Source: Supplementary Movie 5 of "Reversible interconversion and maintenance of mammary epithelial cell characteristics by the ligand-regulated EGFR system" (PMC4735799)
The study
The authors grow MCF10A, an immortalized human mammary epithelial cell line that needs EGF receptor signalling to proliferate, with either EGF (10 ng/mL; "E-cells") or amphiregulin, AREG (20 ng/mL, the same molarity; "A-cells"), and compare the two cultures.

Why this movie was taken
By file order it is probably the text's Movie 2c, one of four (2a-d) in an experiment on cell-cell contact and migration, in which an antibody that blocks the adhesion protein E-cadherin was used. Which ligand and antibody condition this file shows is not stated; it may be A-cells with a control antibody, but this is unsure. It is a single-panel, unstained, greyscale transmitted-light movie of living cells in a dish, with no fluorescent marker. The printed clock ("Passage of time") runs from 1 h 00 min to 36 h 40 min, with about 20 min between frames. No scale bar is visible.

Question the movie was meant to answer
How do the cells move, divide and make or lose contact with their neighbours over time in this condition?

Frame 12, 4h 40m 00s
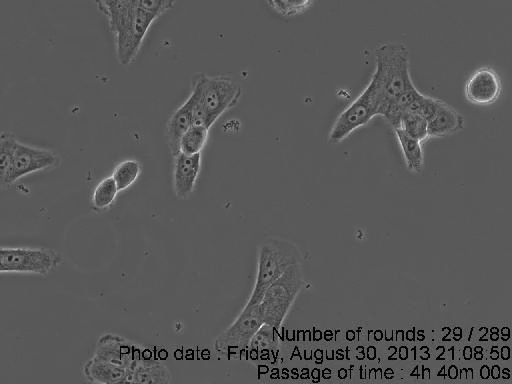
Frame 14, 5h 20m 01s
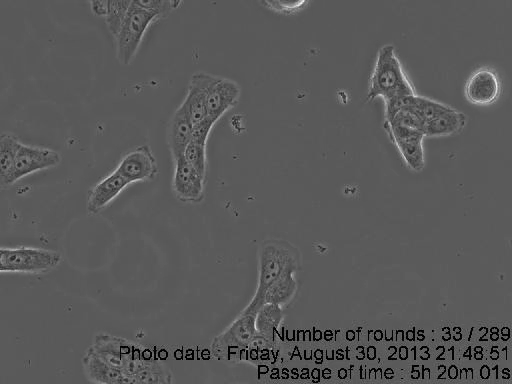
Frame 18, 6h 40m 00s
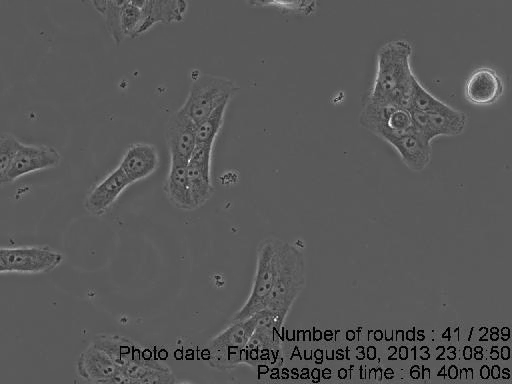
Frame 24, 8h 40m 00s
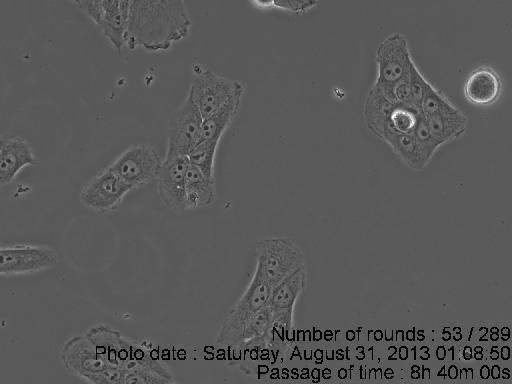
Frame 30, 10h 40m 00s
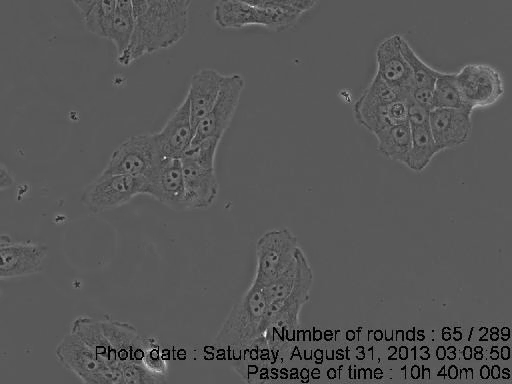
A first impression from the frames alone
A possible cell-in-cell event: the enclosed cell may look alive first and degenerate later. A middle cell is thick and swirled at about 4 h 40 to 5 h 20. A bright-rimmed ring surrounds nucleus-like contents at 6 h 40, becomes a bright capped sphere by 8 h to 8 h 40, turns irregular at 9 h and is nearly flat at 10 h, with a nucleus-like disc and one dark spot inside. From 10 h 40 to 12 h the ring is distinct again but its contents are coarse and granular. Entosis is well known in mammary epithelial cells, including MCF10A in suspension. The sequence suggests engulfment, a failed release, then death of the inner cell between about 10 h and 11 h. A macropinocytic vacuole or an overlying cell could produce some of these stages.

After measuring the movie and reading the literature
A breast cell swallowed and digested by neighbour?
In one attached island of human breast epithelial cells, a single cell-like body becomes ringed by a bright halo, keeps a nucleus-like spot for about three hours, then turns granular, shrinks and vanishes among its neighbours over about nine hours, most probably a cell enclosed and digested by a neighbour.

What cannot be tested comes first. The movie is unstained and single-plane, so nothing in it proves that the ringed body lies inside a host, that it was alive when enclosed, or that lysosomes digested it. This is one event, in one of six movies.

The reader's sequence itself is real. A flat nucleus with one nucleolus sits at about (400,120) until frame 17; twenty minutes later a bright ring stands on the spot. Ring brightness climbs from background to 169 by frame 23, falls to 101 at frame 29 and returns to 148 by frame 33. At frames 27-29 the contents look like a nucleus with one dark spot, and at frame 28 their texture lies within that of five healthy nuclei. The spot then breaks up, and at every frame from 31 to 37 the contents are coarser than every other disc sampled in the island. Texture was also extreme at frames 23-26, when the bright cap overlaps the disc, so it cannot date death by itself; the loss of the single spot at frames 29-31 carries that point.

After the reader's window the body stays between two nuclei, shrinks from 9 to 7 pixels in radius, is a dark remnant at 19 h 40 min and is gone by about 20 h 20 min. I tested whether it moves with the cells around it: 13 of 25 steps agree within 3 pixels, against 6.9 by chance (p=0.0005), but the agreement is along x and almost absent along y. This is partial support, and a body wedged between cells would pass too.

The best reading is a cell-in-cell event with death and clearance of the enclosed cell, about 75%; living entry, as in entosis, about 50%. The main rivals are uptake of a dying cell and death in place between neighbours. 'Failed release' is not shown. A kidney-shaped nucleus appears beside the ring at frames 24-28, but the ring's own spot is visible at the same time. A two-nucleus host is possible only.

Five other movies gave no full repeat and one partial one, a lobed ringed body lasting about 22 h in an E-cell-like culture, not digested and with hidden origin. I did not score all cells, so ligand or antibody effects are untested.

The paper's searched text, its legend and Supplementary Fig. 7 do not report it. Nearest is Durgan 2017: adherent entosis with shrinking corpses and multinucleate hosts, after Cdc42 loss or in cancer lines. MCF10A entosis after suspension is established. What is left is one apparently unprovoked example in attached MCF10A: a new case of a known kind.

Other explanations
1. Uptake of an already dying or apoptotic cell (about 25%): for, sudden ring at f18, irregular bright form at f25, and high texture at f23-26; against, nucleolus-like spot and healthy-range SD at f27-28. The lobed lasting body in Supplementary Movie 1 looks different.
2. A cell on or between neighbours that dies in place and is cleared or extruded (about 17%): for, bright cap at f22-26 means height, and weak co-motion in y; against, 13 h between the same two nuclei, shrinking there, not seen floating off.
3. Macropinocytic or empty vacuole (4%): against, spot, then grains, then a shrinking dark core.
4. The nucleus under the ring simply comes out beside it (4%): a kidney-shaped nucleus does appear beside the ring at f24-28; against, the ring's own spot is visible at the same time at f27-29, and the new nucleus probably continues the one at (404,103) in f17-22. Crowding makes that trace uncertain.
5. Mitotic entry: the f11-14 disc may be a dividing cell; this concerns entry only and is undecided.

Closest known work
Nearest: PMC5505699 (Durgan 2017, passages opened). Same: adherent epithelial cells, inner cell death, shrinking corpse, multinucleate hosts more frequent. Differs: Cdc42-depleted 16HBE and MCF7 or cancer lines; entry at or after mitosis, not shown here; no MCF10A match in the passages searched.
PMC7822940 (2021, opened): MCF10A inner cells, acidification, death, degradation, some staying alive. Differs: cell-in-cell made in suspension for 6 h, then plated.
PMC7563411 (review, opened): entosis first described in non-adherent MCF10A and MCF7; states that only non-cancerous HaCaT did it while adherent, under 0.05%.
PMC3409234 (2012, opened): matrix-attached MDA-MB-468 expressing LIP engulf, break down or release neighbours.
Left as new: at most one unprovoked example in attached MCF10A. One search for EGF/AREG and entosis gave no link.

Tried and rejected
Tracing the inner cell before frame 15: nuclei overlap in the thick disc, so its mother and way of entry are unknown. Counting dark spots: noisy, not used. Texture as a death clock: rejected, because it was already high at f23-26. Second candidate at the right edge (f28-72): flattens, keeps a healthy nucleus; overlap or non-lethal, not a repeat. Bright 'target' nucleus at the top, f70-108: ordinary refractile nucleus. Rings in Movie 6: small wedged cells that re-spread. Bright body in Movie 2, f90-114: small, origin unclear.

